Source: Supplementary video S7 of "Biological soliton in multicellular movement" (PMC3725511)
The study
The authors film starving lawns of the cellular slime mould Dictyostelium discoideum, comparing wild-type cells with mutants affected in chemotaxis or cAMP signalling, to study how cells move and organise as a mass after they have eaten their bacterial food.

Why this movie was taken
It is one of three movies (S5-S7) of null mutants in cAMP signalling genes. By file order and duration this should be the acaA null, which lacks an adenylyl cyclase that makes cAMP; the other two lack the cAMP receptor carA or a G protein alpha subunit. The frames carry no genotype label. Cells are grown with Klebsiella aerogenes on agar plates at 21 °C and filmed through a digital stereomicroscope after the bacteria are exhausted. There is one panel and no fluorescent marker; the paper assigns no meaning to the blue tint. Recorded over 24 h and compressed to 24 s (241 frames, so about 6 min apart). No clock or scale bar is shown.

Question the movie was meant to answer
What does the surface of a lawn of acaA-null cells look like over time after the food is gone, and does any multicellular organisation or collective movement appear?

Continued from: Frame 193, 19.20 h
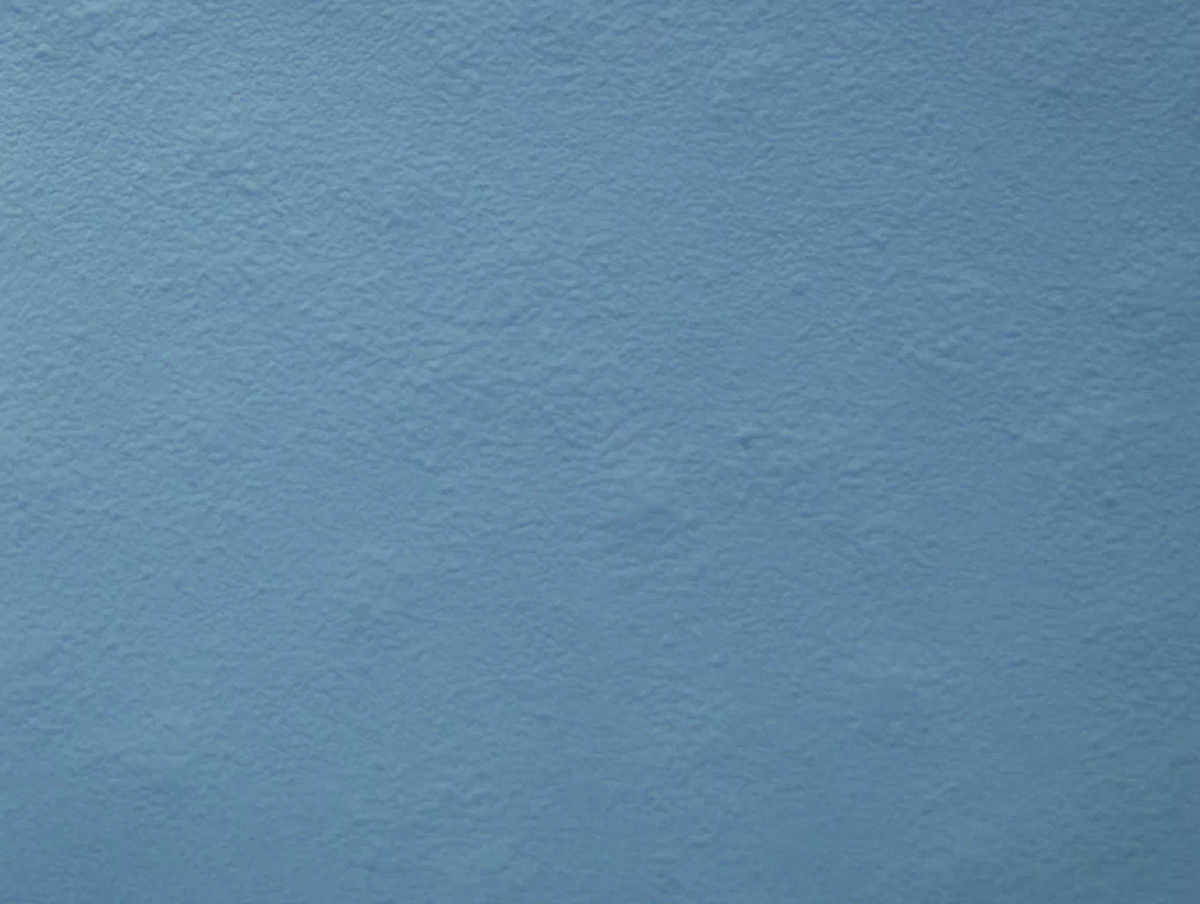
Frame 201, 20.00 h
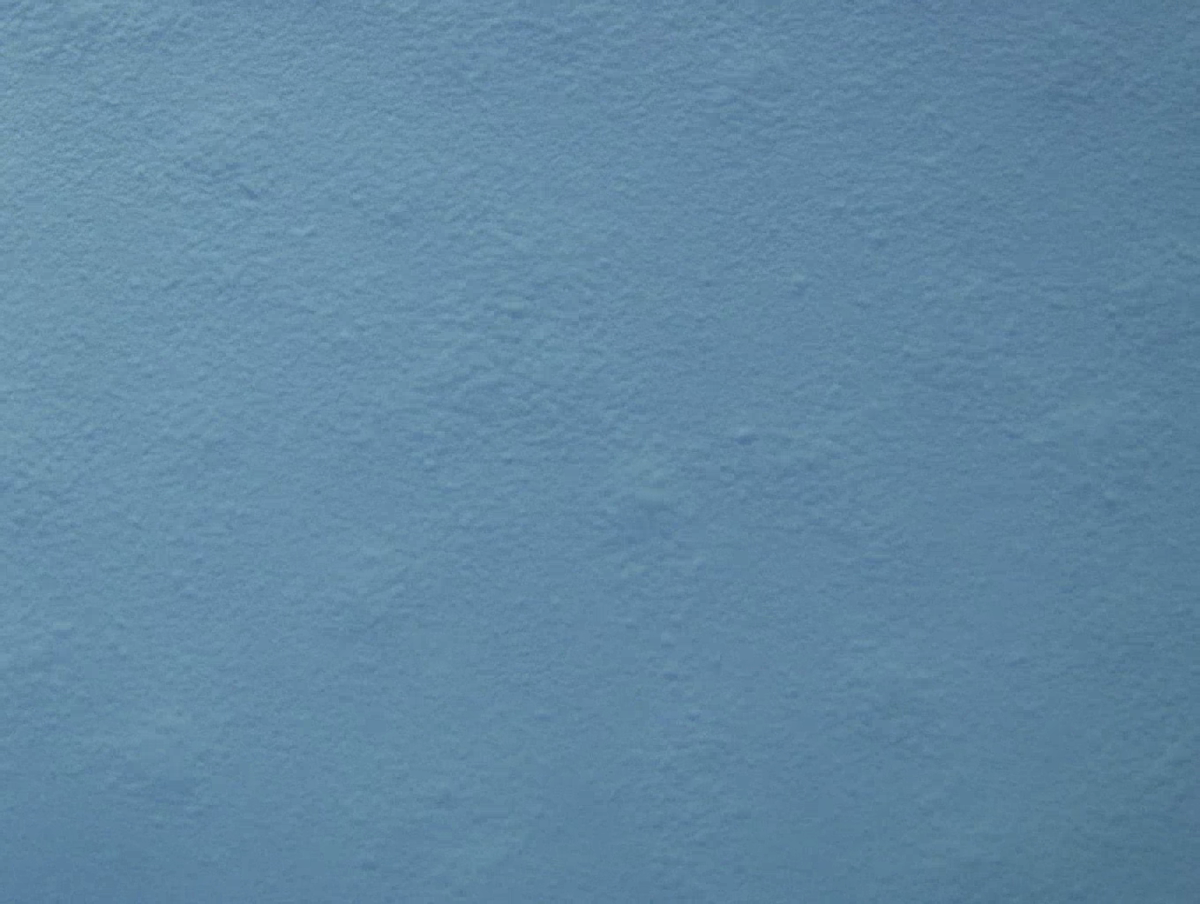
The starving amoebae remain an unaggregated sheet at 20.0 h. On the lower flank of the upper-left swell, a short, shadowed ridge holds the contrast it already has at 19.2 h and stays in place through 20.0 h. It lies a little apart from the small bump beside that swell, which is at its faintest around 19.7 h but remains detectable. Cells may be clumped at both sites, or the layer may be buckled; the surface view cannot separate these.

The pebbling softens gradually after 19.2 h as the refreshed video frame degrades, so that softening does not report the cells. The bump right of the central swell persists without clear growth, and no streams or bare territories open. Structures that keep their sites while surface pebbles are exchanged suggest something local and fixed, and without relayed cAMP none recruits more distant cells.

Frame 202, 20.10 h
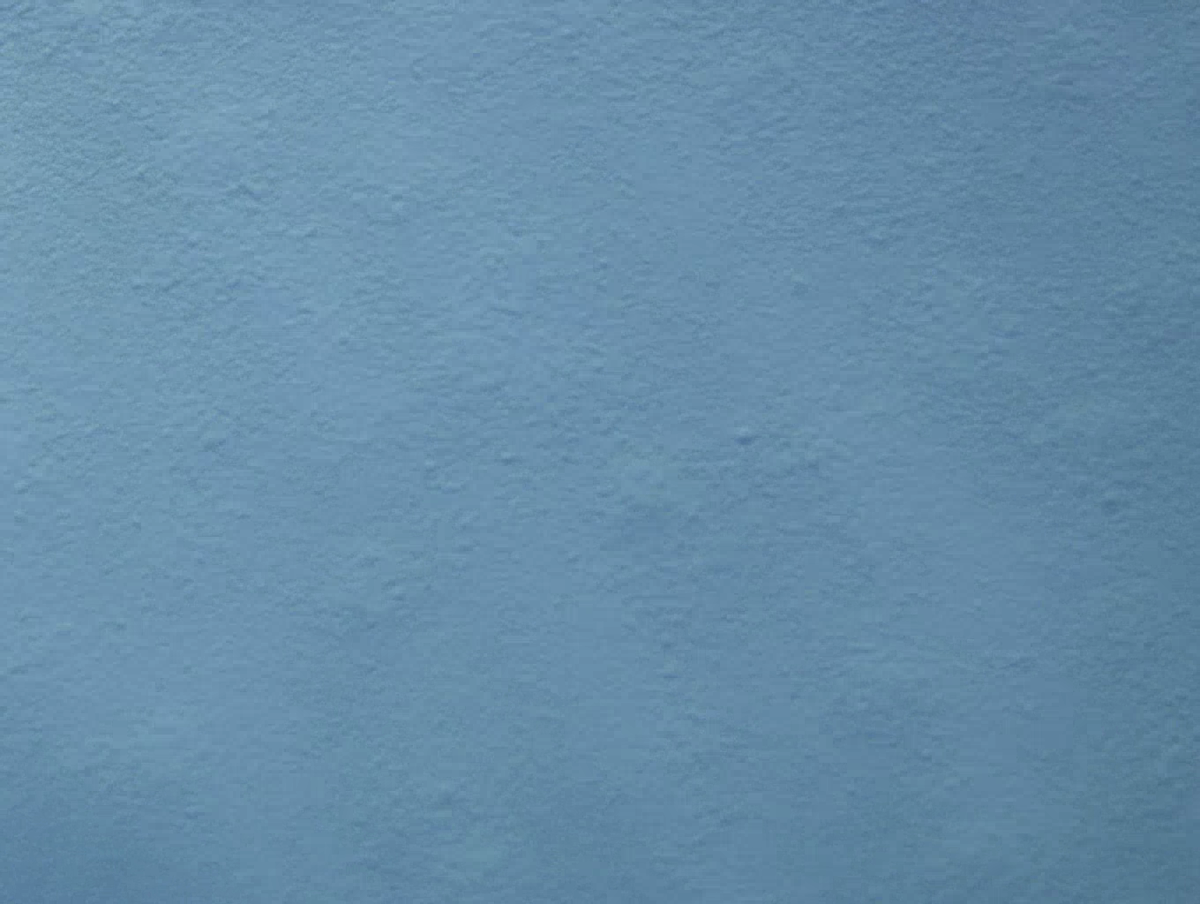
The starving amoebae did not visibly reorganise over these six minutes. The bump right of the central swell keeps its place and size, a small bump near the right edge also stays put, and the short ridge on the flank of the upper-left swell remains, though fainter. None is gathering neighbours.

Pebbling softens in patches, mainly between the central swell and the right edge, while the lawn brightens by about 4%. This repeats the reversible smoothing at 13.6, 14.6 and 19.1 h, so a passing optical haze and compression explain it better than cells flattening together. The fainter ridge therefore cannot be read as a clump loosening.

Cells could in principle move together without cAMP, by following neighbours they touch, as a non-chemotactic Dictyostelium mutant does (PMC7213982). In this paper's movie of that mutant the group appears as a raised band that shifts its position; no such band is visible here. Any crawling is probably still local and uncoordinated.

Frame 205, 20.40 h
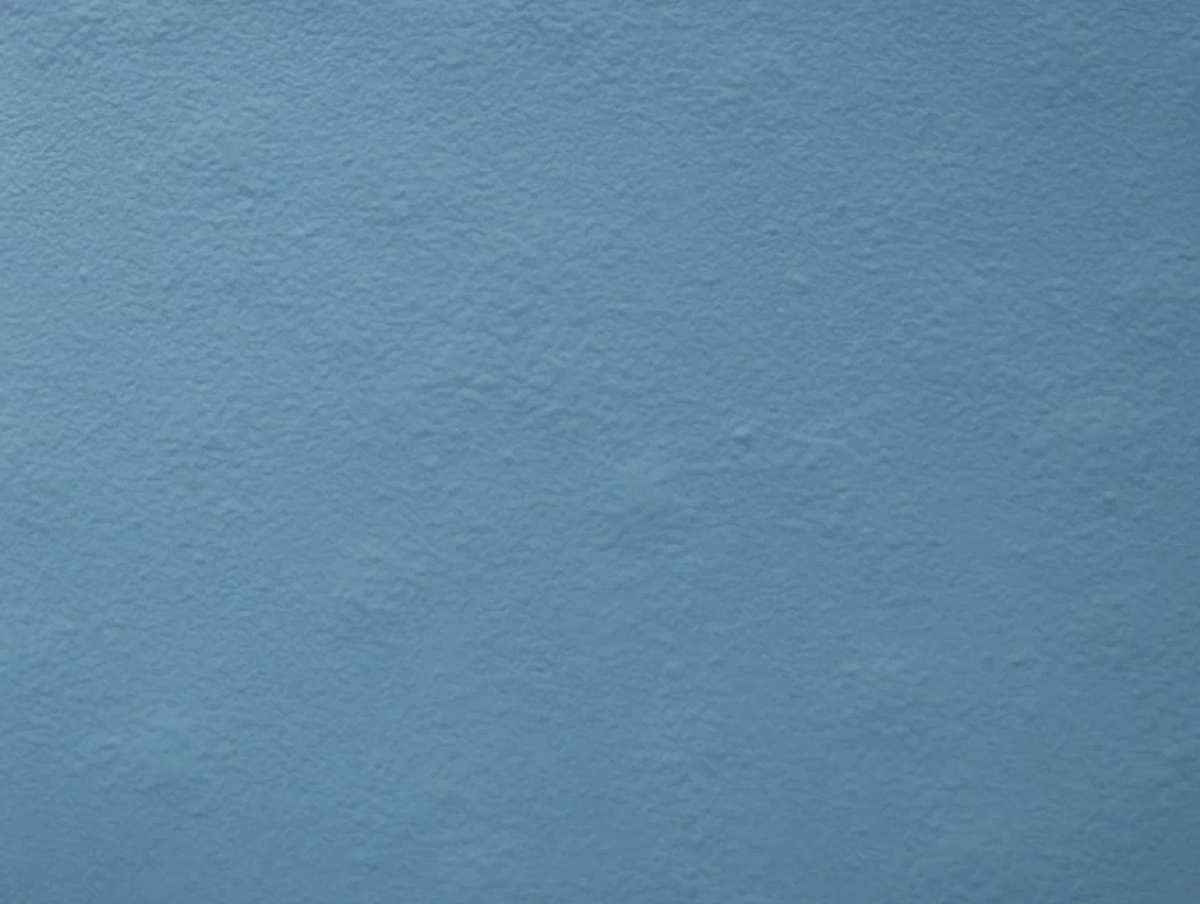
The starving amoebae did not visibly reorganise over these 18 minutes. The bump right of the central swell and the small one near the right edge keep their places and sizes, and no streams, bare territories or moving bands of cells appear.

These fixed bumps are informative: a freely crawling amoeba could cover many body lengths in 18 minutes, so the layer around them is not flowing in a shared direction. Cells within a bump may be held by adhesion, or may leave and be replaced evenly; an immobile fold or something lodged under the layer is also possible.

Pebbling returns gradually to the smoothed area near the right edge, then short wrinkles sharpen across the whole lawn within the last frame. With no advancing front, that jump is the video refreshing rather than a shared change in cell shape. The short ridge on the flank of the upper-left swell remains at the same modest contrast.

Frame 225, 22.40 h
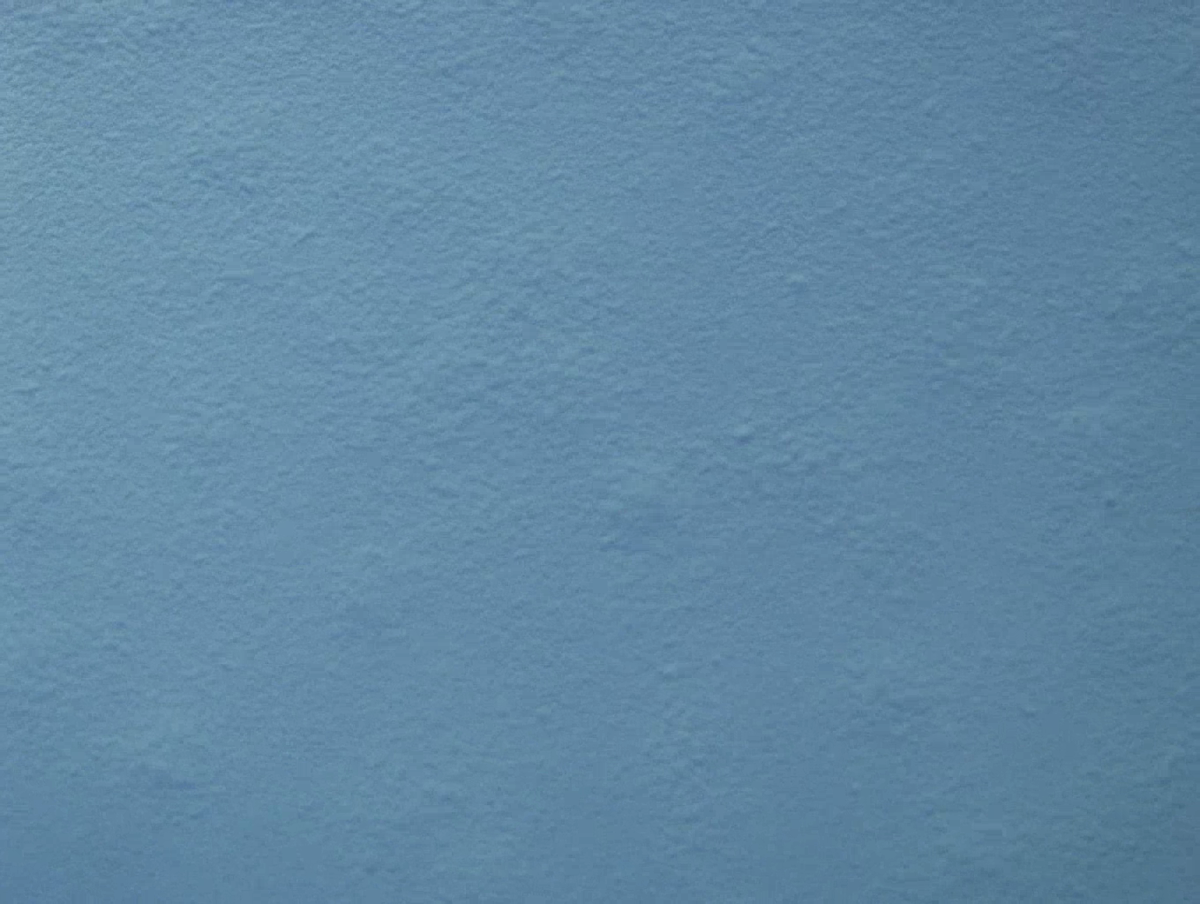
The starving amoebae remain an unaggregated sheet at 22.4 h, a time when the wild-type lawn filmed in the same way carries finished fruiting bodies. The broad swells hold their places and level a little further, and the bumps right of the central swell and near the right edge neither shift nor spread, so two more hours of any local crawling have produced no net gathering.

The shadowed ridge on the flank of the upper-left swell is distinct around 21.0 h, dips near 21.8 h and is visible again at 22.4 h. A tiny bump near the left edge fades between about 20.9 and 21.8 h, and the one to the lower right of the upper-left swell weakens too; a few cells may have spread back into the layer, or small folds relaxed.

In other work, acaA-null cells forced to overproduce the PKA catalytic subunit can build fruiting bodies under some conditions (PMC3316131). If this is that strain, low PKA activity probably adds to the block by leaving developmental genes weakly expressed.

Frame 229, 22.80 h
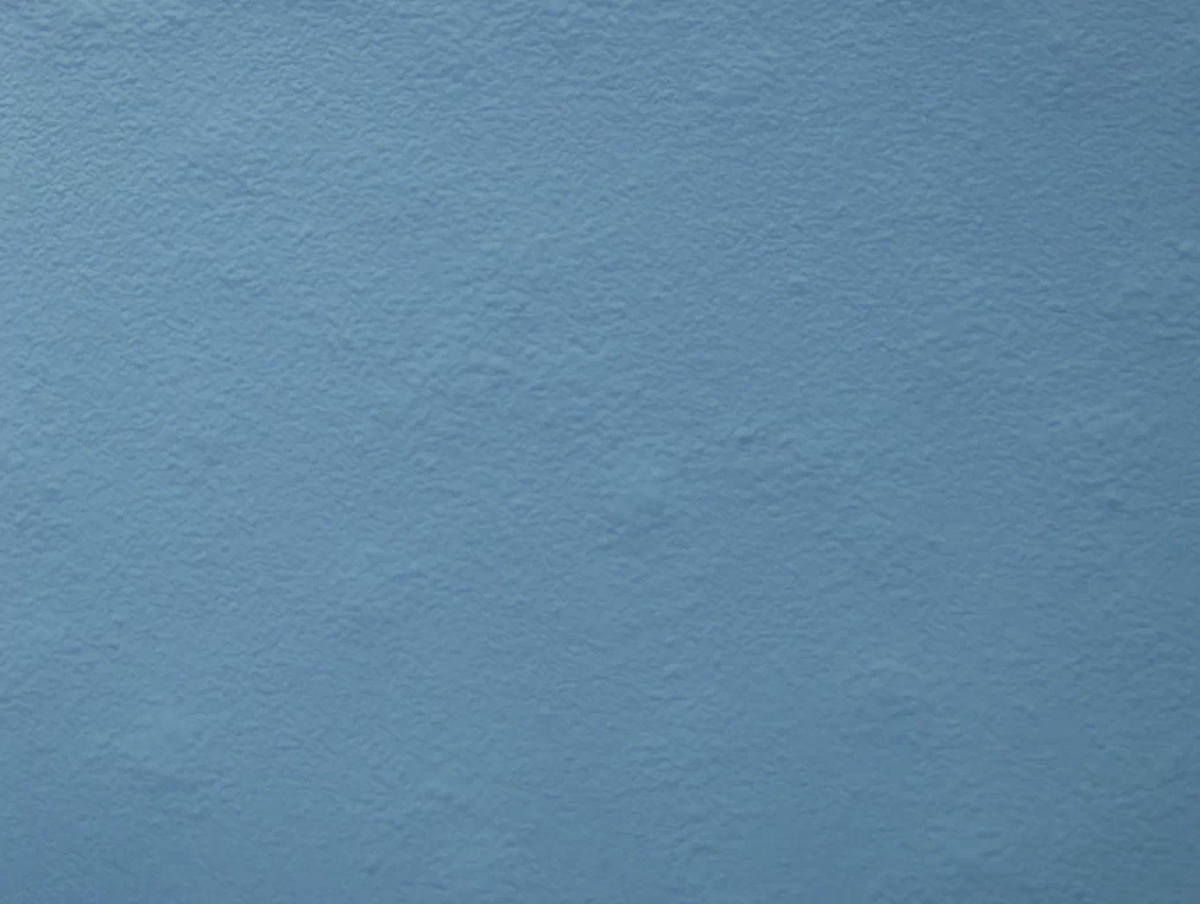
The starving amoebae did not visibly reorganise over these 24 minutes. The small bumps right of the central swell and near the right edge keep their places without growing, and no streams, bare territories or moving bands appear, so cells are still not being recruited to any point.

The whole lawn brightens by nearly 3% at 22.5 h and fades back, and its pebbling stays soft through 22.7 h; short wrinkles then sharpen across nearly the whole lawn within one frame, as they did at 20.4 h, when the video refreshes. With no advancing front, these are optical rather than cells changing shape together. The ridge on the flank of the upper-left swell is less distinct at 22.8 h, but it has faded and returned before.

The sheet also shows no holes or obvious thinning after almost a day on film, so there is no sign of massive cell loss. The block is therefore more likely to lie in organisation than in survival, although the surface view does not measure viability.

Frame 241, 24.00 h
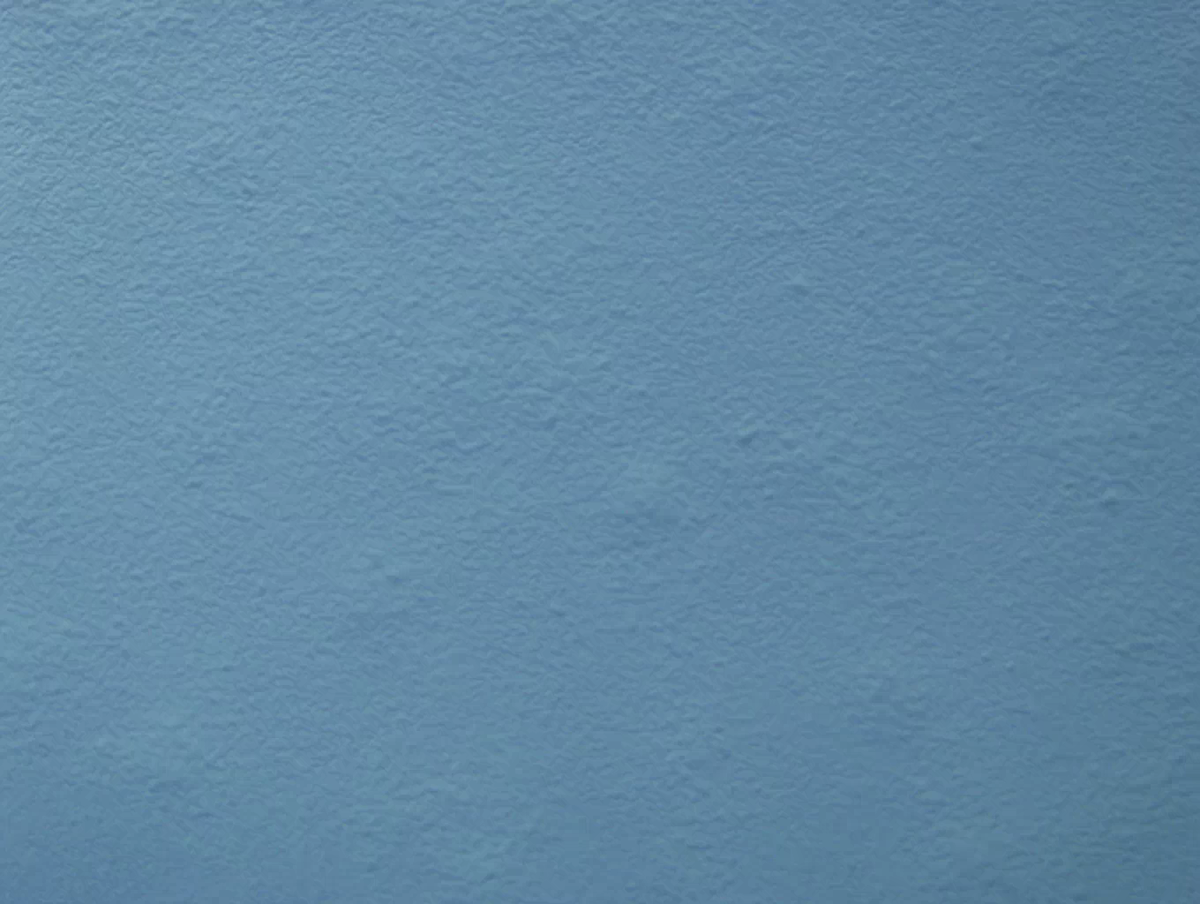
The starving amoebae end the day as they began, in one unaggregated sheet, but a flatter one: the broad swells have kept their sites and lost about 55% of their shading since the start, so the mass has levelled instead of heaping up. Over the last 72 minutes the bumps right of the central swell and near the right edge keep their places without spreading, and no streams, bare territories or moving bands of cells appear. The ridge on the flank of the upper-left swell is distinct again from about 23.2 h, and the bump beside that swell is still detectable where it stood at 0 h. Something holds these sites, either clumped cells or a fold in the layer.

Across 24 h, any local crawling and adhesion have therefore produced no visible multicellular organisation or collective movement. If this is the acaA null, cells without adenylyl cyclase A probably cannot relay cAMP to amplify chance crowding, and they show no contact-based substitute at this scale. The surface view cannot follow individual cells or exclude small, brief groups, and this paper's two companion movies of other cAMP-signalling nulls look the same.

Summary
Starving Dictyostelium amoebae normally aggregate by relaying cAMP: adenylyl cyclase A makes it, cells secrete it, and neighbours sense it, crawl toward it and release more. This feedback turns chance crowding into streams and mounds. The strain here is probably the acaA null, judged by file order and duration. In other work such cells can climb a cAMP gradient but cannot sustain the relay, polarise poorly and adhere weakly (PMC3316131).

At 0 h the cells form a continuous, pebbled sheet over broad swells. At 10.9, 14.7, 20.0 and 24.0 h it is still one sheet, without streams or bare territories, but the swells flatten steadily and lose about 55% of their shading. The finest relief is rearranged within about an hour without shared drift, probably by local crawling, although compression contributes. A few small bumps keep fixed sites: one beside the upper-left swell is present from the start, loses nearly half its contrast between 16.6 and 17.0 h and remains detectable to the end; one right of the central swell sharpens until about 21 h; one near the right edge becomes clear by about 18 h. None spreads or recruits neighbours. Any local crawling and adhesion therefore did not organise the mass.

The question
The lawn's surface stays a continuous, finely pebbled or wrinkled sheet for 24 h, and neither multicellular organisation nor collective movement becomes visible. The frames at 0, 10.9, 14.7, 20.0 and 24.0 h show this. In this paper's wild-type movie, streams begin at about 3 h, bare ground opens by 5 h and fruiting bodies rise by about 16 h. Broad relief changes about ten times less per hour here than at its peak in the wild type or in the travelling bands of the non-chemotactic mutant KI-5. Brief brightening and smoothing at 10.8, 13.6, 14.6, 19.1, 20.1 and 22.5 h has no advancing front and reverses, and similar haze occurs in the wild-type movie, so it is not evidence of waves.

The movie answers clearly for large aggregates and lasting moving bands, but only partly overall. Single cells are not tracked, six-minute sampling could miss brief groups or waves, and the genotype is inferred. It cannot separate acaA loss from loss of carA or its G protein; the companion movies of those nulls look alike.

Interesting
First, the broad swells keep their sites but flatten steadily, and they do so by a similar fraction over 24 h in the two companion nulls; the wild-type swells also shrink before streaming. The levelling therefore probably needs no cAMP relay. Cells may spread out by undirected crawling, or finish leftover bacteria, or moisture may be lost. Confidence is high for the flattening and low for its cause. Repeated optical height profiles, with and without an actin inhibitor, would test whether motility is needed.

Second, several small bumps stay fixed for many hours while the pebbling around them turns over, and some sharpen as the layer flattens. Folds or agar irregularities may fix them; adhesive clumps are possible, but in other work acaA-null cells make little DdCAD-1 or csA (PMC3316131). Confidence is low. Confocal imaging of mixed labelled cells would show whether cells are held or exchanged.

Third, the sheet shows no holes or obvious thinning after a day, so many cells may survive without aggregating, perhaps through autophagy, which other work shows supports survival of starved cells (PMC7290328). Confidence is low, because dead cells could remain in place. Viability staining, regrowth counts and an acaA/atg double mutant would test this.

